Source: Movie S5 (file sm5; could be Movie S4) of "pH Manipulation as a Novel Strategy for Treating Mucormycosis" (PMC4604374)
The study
The authors test how acetic acid affects Mucorales, the filamentous fungi that cause mucormycosis, and compare it with other acids. They use growth readings, colony counts, intracellular pH measurements and time-lapse microscopy.

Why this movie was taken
It appears to belong to the set Movies S1 to S5, in which spores of Rhizopus microsporus (a clinical isolate) were filmed from before germination in medium with different acetic acid concentrations. Which concentration this file shows, or whether it is the control without acid, is not stated; the medium (Sabouraud broth or serum-containing RPMI) is also unsure. The movie is greyscale transmitted light, a single panel, with no fluorescent marker. It was taken with a 20x long-working-distance objective for 18 h. The printed clock runs from 0 to 1080 min over 217 frames, so about 5 min per frame. No scale bar is visible in the first or last frame.

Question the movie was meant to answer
Do the spores germinate and grow in this condition over 18 h, and if so, when and how?

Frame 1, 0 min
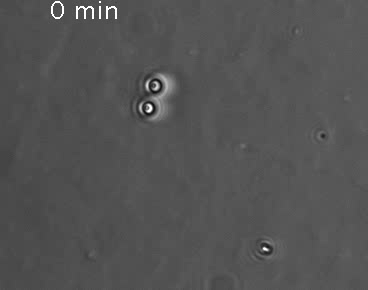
The system is a handful of sporangiospores of Rhizopus microsporus, the dormant, asexual spores through which this mould spreads and starts infection. Each is a single cell, usually with several nuclei, packed with reserves inside a thick wall. In Mucorales generally, water and nutrients wake such a spore: metabolism restarts, the cell swells evenly for a few hours as new wall is laid down all around, and then secretion focuses at one site and a germ tube emerges, extending by tip growth into a broad, mostly undivided hypha.

Acetic acid could interrupt this sequence. Its undissociated form crosses the membrane and releases protons in the more neutral cytoplasm, so the cell must spend ATP pumping them out; the acid dose in this file, if any, is unknown.

At 0 min the spores appear ungerminated. Two round cells lie side by side, and a third, smaller and slightly oval, sits apart; all are compact and strongly refractile, as expected of dense, walled spores, and none bears a germ tube. The tiny dark body is probably debris or an out-of-focus particle. One frame cannot separate dormant, just-activated and dead spores; swelling, then polarised outgrowth, would show which are viable.

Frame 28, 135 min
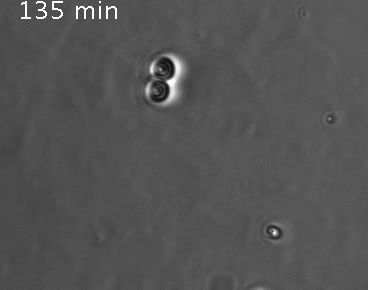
The paired spores have broken dormancy and are in isotropic swelling. Both grow steadily and stay round, reaching roughly one and a half times their starting diameter, which implies about a threefold gain in volume. The bright cores they had at the start fade within the first 45 min, as expected when water enters and dilutes the dense contents, though a focus shift may add to this. In germinating fungal spores generally, osmotic uptake drives the expansion while the wall loosens and new material is added around the whole surface. Continued enlargement over two hours therefore suggests active metabolism rather than a brief soaking. The two spores swell almost in step, with diameters matching within a few per cent at 135 min, so they probably activated at nearly the same time.

The solitary oval spore stays small and refractile, with only a slight, focus-sensitive change at the end, so it may be dormant, slow or dead. No cell has a germ tube. Any acid present has not prevented activation of the pair, but polarised growth remains untested.

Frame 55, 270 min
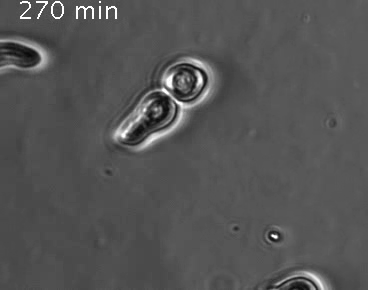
The lower spore of the pair has switched from isotropic swelling to polarised growth. Both spores enlarge as spheres until about 225 min, when they are a little over twice their diameter near the start; in the related R. delemar, spores likewise swell from about 5 to 13 µm before a germ tube emerges [PMC6158513]. By 235 min the lower one is clearly tapered, and by 270 min it bears a broad, blunt germ tube about as long as the spore body. In filamentous fungi generally, actin-guided vesicles bring membrane and wall-building enzymes to one site, where turgor extends the new wall. The tube emerges opposite the neighbour; contact may bias the site, but one case cannot show it. The pair pivots as it grows.

The upper spore swelled almost equally, yet remains nearly round, its edge only slightly angular, so size alone does not explain which polarised first. A hypha-like tip enters from outside the view by about 245 min and advances quickly. Another enlarged cell at the edge gains a shoulder on one side by 270 min and is probably polarising too. The oval spore still has not swollen, making dormancy or death likelier than a short delay. Any acid present therefore permits germination.

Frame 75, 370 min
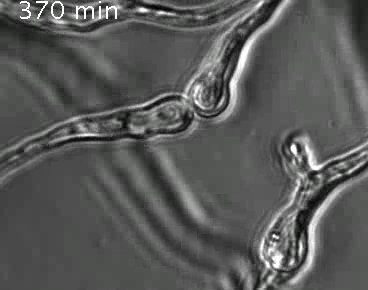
Both paired spores have now become hyphae, and extension accelerates once polarity is set. By 280 min the upper spore has a tapered germ tube, about three quarters of an hour behind its neighbour; this tube more than doubles in length between 305 and 315 min, and both tubes have run out of view by 320 min. In filamentous fungi generally, a lengthening tube supplies more vesicles to its tip, which could explain the acceleration. The second tube also emerges opposite the contact, strengthening the case for a contact bias, though the two spores share one pair. The spore bodies persist, their shifting clear regions probably vacuoles enlarging as cytoplasm moves tipward.

The cell at the edge also germinates, its tip leaving focus from about 310 min. Between 340 and 345 min a germling, probably this one, swings abruptly into view, probably pushed by its own or neighbouring growth; its short fork may be a young branch. The oval spore is unswollen at 340 min. From 360 min a body of the same size and shape lies in the same place, now superimposed on the germling's spore, so it has probably not moved, swollen or germinated. Blurred hyphae now cross other planes: vigorous growth fits the control or a permissive acid dose.

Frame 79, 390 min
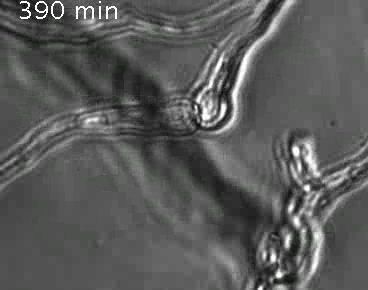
The mycelium is now filling depth as well as area, and the older parts are being moved rather than enlarged. In filamentous fungi generally, wall behind the tip has stiffened, so new length is added only at the apex. Here the two spore bodies keep their size but are shoved together: they touch edge to edge until 385 min, then their outlines overlap at 390 min, so one has probably ridden over the other as their tubes, or hyphae around them, push. The left spore and its tube blur as this happens, along with the upper hypha, suggesting that they shift in height. An out-of-focus hyphal bundle crossing the pair also sweeps closer to it.

The short fork on the right-hand germling barely lengthens in 20 min, unlike the earlier germ tubes, so it is either a slow branch or one growing along the viewing axis. The spore body beside it changes texture, from vacuole rearrangement, defocus or an overlying hypha. No cell shows clear collapse or lysis.

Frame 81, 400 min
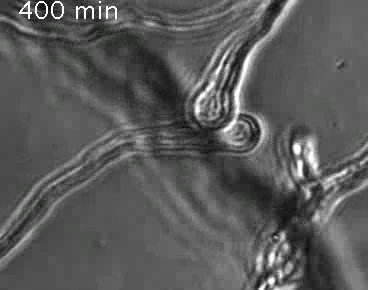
The left spore body has slipped past its partner and now protrudes beyond it. Its germ tube moves with it and keeps its bends, so this is a nearly rigid shift of hypha already formed, not new growth. Almost all the displacement, well over one spore diameter, happens by 395 min, and the pair then barely moves. This supports the earlier reading that the two lie at different heights, and shows they are not firmly stuck together.

The spore moves away from its own growing end. That would fit a tip that is obstructed out of view, so that continued apical extension drives the base backward until contact or friction gives way and stored bending is released; hyphae pushing from other planes could do the same. Both bodies stay round, with no second germ tube.

A thick, out-of-focus hypha now crosses beside the right-hand germling and darkens its middle, so the loss of detail there is not evidence of lysis. Its fork has still not lengthened.

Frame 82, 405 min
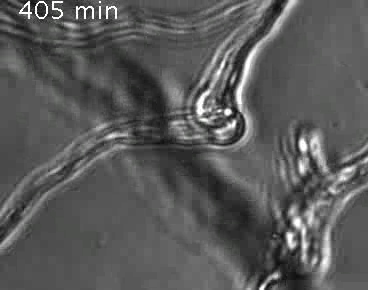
The left spore body has slid partway back toward its own germ tube, giving up under half a spore diameter of the distance it had just gained, and again overlaps its partner. Its tube shifts with it and keeps its bends, so this is again passive motion of stiffened wall, not growth. The partner barely moves, so the two are still free to slide past each other.

The reversal weakens my earlier idea of a one-way release after obstruction. The crossing out-of-focus hypha moves to the same side, so probably the network is flexing, with tips growing elsewhere shifting the load on these older segments; whether that hypha drags the spore or both are pushed is unclear.

As that hypha moves off the right-hand germling's middle, granular contents reappear within an intact outline, supporting overlap rather than lysis. Its fork shifts slightly without clearly lengthening. Neither spore body shows a second germ tube.

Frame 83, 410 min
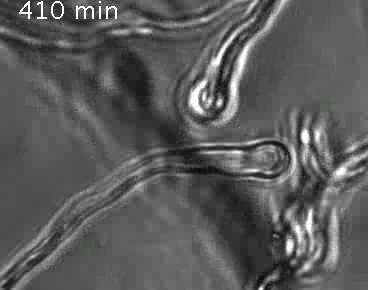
The two germinated spores have come fully apart, which shows that neither adhesion nor fusion was holding them together. The left spore body moves away from its own growing end by a little over one spore diameter in 5 min, more than undoing its last retreat. Its germ tube travels with it and keeps its main bend, so preformed hypha has again shifted with little change in shape. The partner moves only slightly the other way.

The out-of-focus crossing hypha does not follow this jump, so my suggestion that it might drag the spore looks unlikely. Pushing from the spore's own tip, out of view, fits better: growth would load the tube until friction or contact gives way, producing jerky slips. Flow or disturbance of the whole network remains possible.

Now uncovered, each spore body has an intact outline and one germ tube, so their earlier confused texture came largely from overlap. The left spore now lies against the right-hand germling's fork, which still has not clearly lengthened.

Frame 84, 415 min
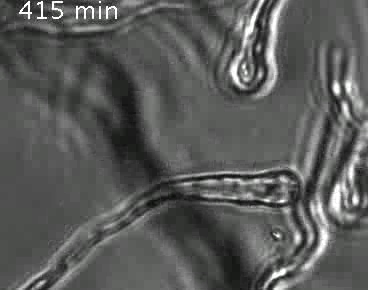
The network is still rearranging under load, and the two germinated spores separate further. The partner spore body moves by about 1.3 spore diameters toward its own germ tube. The left spore moves less, mostly sideways to its axis, and its tube keeps its bend. A small particle between the hyphae, which has the size, shape and place of the oval spore, stays almost in place, so stage drift does not explain this. Pushing from each spore's own tip does not fit the partner's direction, so I now favour forces spread through the mycelium, with other hyphae pushing or pulling these older segments.

The right-hand germling shifts or turns enough to resolve a sharply bent hypha against the left spore's end, beside a separate rounded, refractile end. Part of the earlier "fork" may therefore have been overlapping hyphae rather than a stalled branch. The bend could be buckling under compression or simply how the hypha grew.

The left spore's interior now looks granular within an intact wall. Vacuole rearrangement or a focus change could explain this; there is no visible lysis.

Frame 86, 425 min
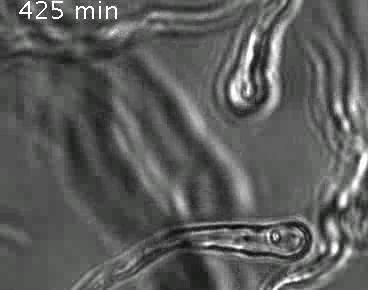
The mycelium is carrying its older parts along together. Both spore bodies now move the same way, the left by about one and a half diameters and its partner by less than one, while the hyphae above and beside them shift similarly. The left body moves roughly twice as far after 420 min as before, and its germ tube keeps its bend, so this is again transport of stiffened hypha. A shared direction supports load spread through the network, probably from tips extending out of view, though flow in the medium could contribute.

The small particle stays put as the left spore slides across it, so the bright dot now seen in that spore is most likely the particle, not a new vacuole or lipid body. The particle is probably attached to the chamber surface; the spore is not.

Broad, out-of-focus hyphae become more distinct nearby, from growth or a height change. The bent hypha beside the left spore is displaced and partly obscured by overlap. Both spore outlines remain intact, without a second germ tube.

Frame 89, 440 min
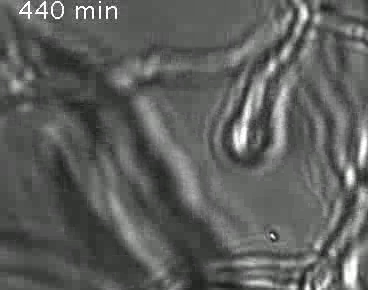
The mycelium keeps carrying its older segments in one direction, and some are also changing height. The left spore body and its germ tube shift sideways throughout, and by 435 min their outline breaks into parallel fringes, so they have probably moved out of the focal plane; the loss of granular detail is not evidence of lysis. The partner barely moves until 430 min, then travels about one spore diameter by 440 min, mostly in the last 5 min. It moves away from its own growing end, with the nearby upper hypha following. This slow-then-fast motion again suggests load building in the network and slipping, though flow remains possible.

The small particle stays in place as the left spore slides off it, confirming that it was never inside the cell.

The bent hypha beside the left spore changes shape, and a straighter segment lies there by 440 min. If these are the same hypha, the bend was at least partly elastic; overlap leaves that uncertain. No new germ tube or branch can be identified with confidence.

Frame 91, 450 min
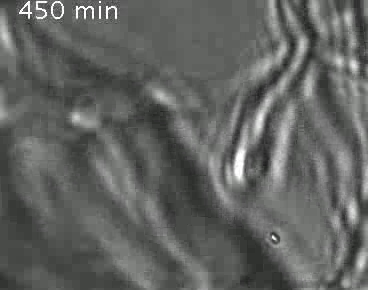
The mycelium is still pushing its older segments along. The partner spore body slides nearly one more spore diameter away from its own growing end, about two thirds of it before 445 min. Its germ tube travels with it, bringing a sharp bend well into view, and the bend advances at least as far as the spore. The stiffened tube is therefore being fed backward from beyond the view, which fits axial loading from a growing or obstructed part of the network. The bend may be buckling under that load or an older change in growth direction.

The broad, out-of-focus bundle shifts toward the spore and now meets or overlaps its flank, while the attached particle hardly moves. The upper hypha first drops toward the bundle and then can no longer be traced, probably through displacement or a height change. The fading of the spore's rounded end is probably defocus or overlap too, since granular contents remain visible; there is no clear lysis. Tip growth itself cannot be measured here.

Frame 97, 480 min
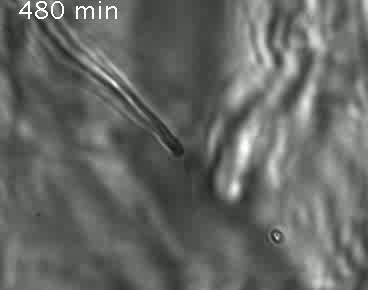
The mycelium now shows tip growth directly: a leading hypha enters the focal plane by 465 min and keeps advancing between the older segments. From 470 to 475 min its shaft passes close to where its tip had been, as expected when new wall is added at the apex. The last step is nearly twice as long, but the shaft has also shifted sideways, so part of that jump is probably transport of the whole hypha. The visible length is unbranched, and its dark end may be dense apical cytoplasm or an optical effect.

The partner spore body slides slightly farther away from its own growing end until about 460 min, then retreats and drifts sideways. Its granular contents give way to parallel fringes and, by 480 min, a blurred outline; defocus and overlying hyphae explain this better than lysis. Continued extension at eight hours shows that any acid present has not stopped growth.

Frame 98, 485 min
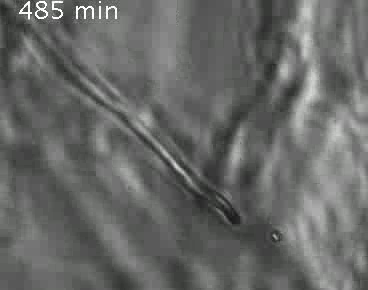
The leading hypha keeps extending at its apex and crosses most of the gap toward the attached particle, advancing about six of its own widths in 5 min. The particle has not moved, so this is not stage drift. The shaft now runs only about one width to the side of the old tip position, which fits new wall added at the front plus a smaller sideways shift. However, a slight bend and a brighter stretch stay at similar distances behind the tip, so forward sliding of the whole hypha probably adds to the advance.

The dark apex persists and the visible length is still unbranched. Its last stretch curves slightly as it passes the former position of the partner spore's rounded end. Contact or sideways load could explain this, though the two may lie at different heights.

That spore's outline is now lost, leaving blurred fringes. Further displacement, defocus or overlap is likelier than lysis.

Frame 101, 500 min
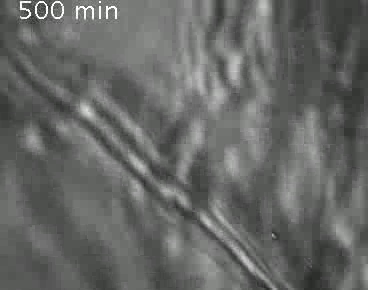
The leading hypha is extending by true apical growth. From 485 to 490 min its blunt, dark tip advances about five widths, somewhat less than in the previous step, while its shaft passes within roughly one width of the old tip position. A bend just behind the old tip stays nearly in place, so new wall at the apex accounts for most of this step; the forward sliding I suggested earlier looks like a minor contributor here. The tip passes beside the attached particle without moving it, then leaves view by 495 min.

The shaft then swings sideways by one to two widths, away from the particle, by 495 min and comes more than halfway back by 500 min. Its distal part moves furthest. This reversal suggests a hypha flexing as load changes in the mycelium rather than one lasting push. Its interior breaks into bright patches and parallel lines, with a small kink by 500 min. Defocus, vacuoles or a second hypha alongside could explain this, so I would not call a branch. Out-of-focus hyphae beyond also rearrange. Nothing indicates that growth has stopped.

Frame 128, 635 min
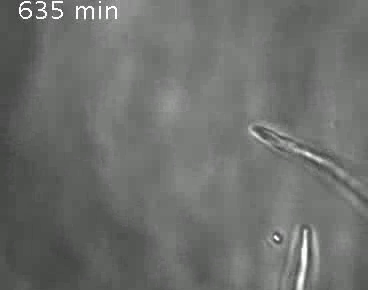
The bulk of the mycelium appears to lift away from the chamber surface, and new hyphae then reach the vacated plane. The long hypha drifts toward the attached particle and crosses it while losing its sharp walls by 520 min; by 590 min only broad shadows of the network remain, yet the particle stays sharp. This makes focus drift unlikely as the cause, and nothing suggests mass lysis. Growth forces may be buckling the mat upward; buoyancy or growth toward oxygen is also possible, though neither is measured here.

By 605 min a rounded tip enters from the side near the particle and can be followed continuously to 635 min. It gains length steadily while its shaft also shifts sideways, and its net advance is only about a third of the earlier leading tip's pace. Its elongated clear compartments are probably vacuoles. A second tip enters by 630 min and lies beside the particle at 635 min, its fringes suggesting a slightly different height. Such arrivals support continued growth beyond ten hours.

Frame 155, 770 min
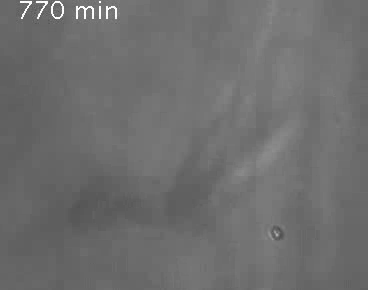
The mycelium repeats its earlier cycle: hyphae extend through the plane near the chamber surface, then probably lift out of it. The two tips seen at 635 min can be followed as they cross most of the field and leave it by 660 min, each having gained at least ten hyphal widths in 25 min. The first advances two to three times faster than before, so apical growth continues strongly near eleven hours. The hypha beside the particle also shifts to its other side, so transport adds to extension. A short projection appears at a bend in the first hypha by 650 min, roughly doubles in length by 655 min and stays joined to the bend as the hypha shifts, so it is probably a young lateral branch.

Both hyphae blur by 680 min, and by 725 min only shadows remain while the particle stays sharp. This recurrence strengthens the case for mat displacement over lysis or focus drift; the particle softens only slightly at 770 min. From 755 min a blurred, elbowed structure slides into the field, so the mat is moving, but without tips in focus, neither continued growth nor arrest can be judged after about 700 min.

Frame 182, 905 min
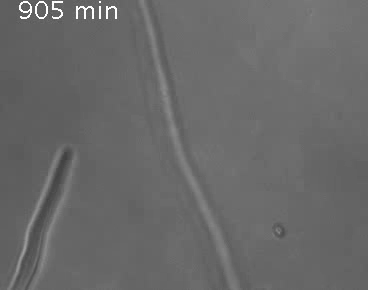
The mycelium is still sending hyphae into the plane near the chamber surface at 15 h. A new tip, absent at 885 min, appears at 890 min and advances by nearly equal steps, two to three of its own widths every 5 min, to show about eight widths of visible length by 905 min. The older part of the shaft hardly moves while the front advances, so this is apical growth rather than sliding. Its blunt, dark apex resembles that of the earlier leading hypha, and internal lines appear only farther back. In growing hyphae generally, dense cytoplasm fills the apex and vacuoles lie behind, which fits this pattern.

The long hypha more probably arrived by transport. A blurred, round-ended part of the old mat, either a hyphal tip or a spore body, is first carried across and out of the field by about 805 min. By 790 min a faint segment of the long hypha shows at the edge, and by about 810 min it spans the view. It sweeps sideways toward the attached particle until about 860 min, slows by 880 min, then nearly stops. It largely keeps its gentle bends, so this is preformed wall moving until the load eases, not elongation. No branch or lysis is visible.

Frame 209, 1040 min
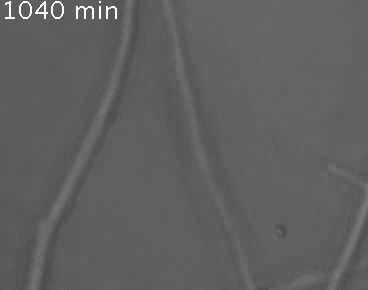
The mycelium is still extending at its tips more than 17 h into the recording. The tip seen at 905 min keeps the same pace until it leaves the view by 925 min; by 930 min the shaft passes almost through the tip's 905 min position and runs at least eight widths farther. Its rear stays nearly in place, so apical growth explains most of this. Another dark-tipped hypha enters near the particle by 935 min and crosses the corner by 970 min; a steeper hypha enters from about 980 min and overlaps it by 995 min.

The first of these hyphae develops a side bump by 950 to 960 min that hardly lengthens by 1040 min. It is probably a stalled or out-of-plane branch. A refractile body drifts with this hypha, so it is either a reserve droplet inside or material stuck to the wall.

After 995 min the walls blur more than the particle, suggesting renewed lifting, with slight defocus, rather than lysis. A nub appears at 1030 min on a stretch of the steep hypha that looked smooth at 1025 min, and by 1040 min it has become a thin side projection, probably a young branch.

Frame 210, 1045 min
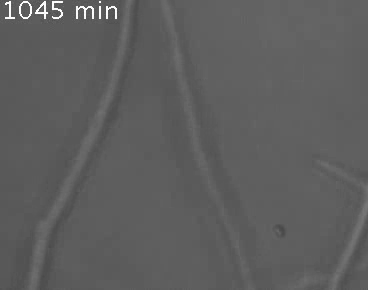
The steep hypha's side projection is extending at its tip, which strengthens the case for a young lateral branch. Its tip moves outward by roughly two of its own widths in 5 min, while its base, the parent hypha and the attached particle stay nearly in place, so sliding of the parent does not explain the gain. A slightly sharper outline could exaggerate the length a little. The junction lies at the edge of view, so an overlapping hypha remains possible. In filamentous fungi generally, a branch forms when secretion and wall loosening establish a new apex in the stiffened side wall; this multiplies the tips that can take up nutrients.

The side bump on the long hypha still does not lengthen, which fits a stalled or out-of-plane branch. The two long hyphae shift only slightly, so the mat is nearly at rest. Localised extension after more than 17 h shows that at least some of the mycelium is still growing.

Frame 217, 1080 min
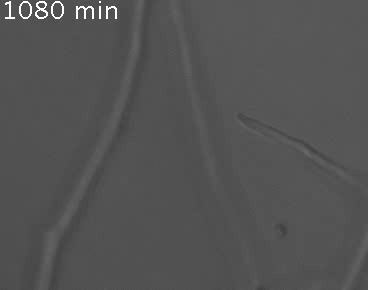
The lateral branch has become a vigorously growing hypha, more than doubling its visible length in 35 min. Its tip slows after 1045 min, then from 1055 min advances about twice as fast, close to its pace at 1040 to 1045 min. This looks more like a brief hesitation, or a change in height, than a steady acceleration. A slight bend near the 1060 min tip position barely moves, drifting a little backward while the tip runs on. As the parent hypha also shifts away from the tip, the gain must come from new wall at the apex rather than sliding. By 1080 min the apex is sharp and dark while the junction side blurs, so the branch is probably growing toward the chamber surface.

The two long hyphae drift slightly, and the middle one fades, probably by lifting. The side bump still has not lengthened.

At 18 h the answer is clear: at least three spores germinated, the first of the pair by about 235 min, and growth never visibly stopped. This fits the control or a permissive acid dose; this movie alone cannot say which.

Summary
Spores of *Rhizopus microsporus* break dormancy, swell by taking up water and building wall all around, then confine growth to one site, where a germ tube extends at its tip. The paired spores were compact at 0 min, had swollen about 1.5-fold in diameter by 135 min and a little over twofold by 225 min, almost in step. The lower one polarised by 235 min, the upper by 280 min. Extension then accelerated, and both tubes left the view by 320 min. A third spore, at the edge, also germinated.

From about 385 to 460 min, finished segments were shoved about by the growing network; their stiffened wall mostly kept its bends. Apical growth was clearest at 485–490, 890–920 and 1045–1080 min, the last in a probable lateral branch. Twice (by 590 and 725 min) the mat probably lifted from the focal plane, and new hyphae later occupied it. These looked narrower than the first germ tubes, although optical fringes exaggerate width. I saw no clear lysis.

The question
The movie answers whether, when and how clearly for this field. Spores germinate and grow: swelling is evident by 135 min, the first germ tube of the pair by 235 min, and the second by 280 min. A hypha entering from outside the field by 245 min had germinated still earlier. Growth continues by tip extension, and the frames from 1045 to 1080 min show it persisting to 18 h. Arrest at around 700–770 min cannot be excluded, because no tip was in focus, but later growth shows it would not have been lasting.

The movie answers only partly what acetic acid does. Untreated spores of the related *R. delemar* in rich medium swell for 4–6 h before germ tubes emerge [PMC6158513], so this timing is not obviously delayed. Among four sister movies probably of the same set, two show no germ tube in 18 h, one shows its first at about 295 min and one at about 170–185 min. This field therefore lies between the two other germinating ones. If the fastest is the control, a mild, permissive dose is likelier here; but doses are not stated and each movie is one small field, so a real delay or the germinated fraction cannot be shown.

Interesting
1. One spore may have stayed ungerminated. The oval body present at 0 min is almost certainly the attached "particle" seen later: it is visible to 340 min, reappears in the same place with the same shape from 360 min, and has not swollen by 1080 min. I am confident of that identity, but not that it is a spore. Dormancy, death or debris would each fit. Focal stacks, viability dye and regrowth in fresh medium could distinguish them.

2. Both paired spores germinated away from their contact. This could reflect avoidance of a neighbour, through local oxygen, secreted signals or wall contact. Confidence in the pattern is high, but in the cause low, from one pair. Emergence angles could be scored in many touching, near and isolated spores, with oxygen varied.

3. The mat repeatedly left the plane near the surface while the attached object stayed sharp. Buckling under growth forces, buoyancy or growth toward oxygen could explain it; *R. delemar* spores float in acidic medium [PMC4784744], though whether hyphae here do so is unknown. The two other germinating movies also end in blurred hyphae, so this need not be an acid effect. I am fairly sure of displacement, unsure of the cause. Three-dimensional imaging with varied oxygen and chamber depth, and growth briefly halted, would help separate these.

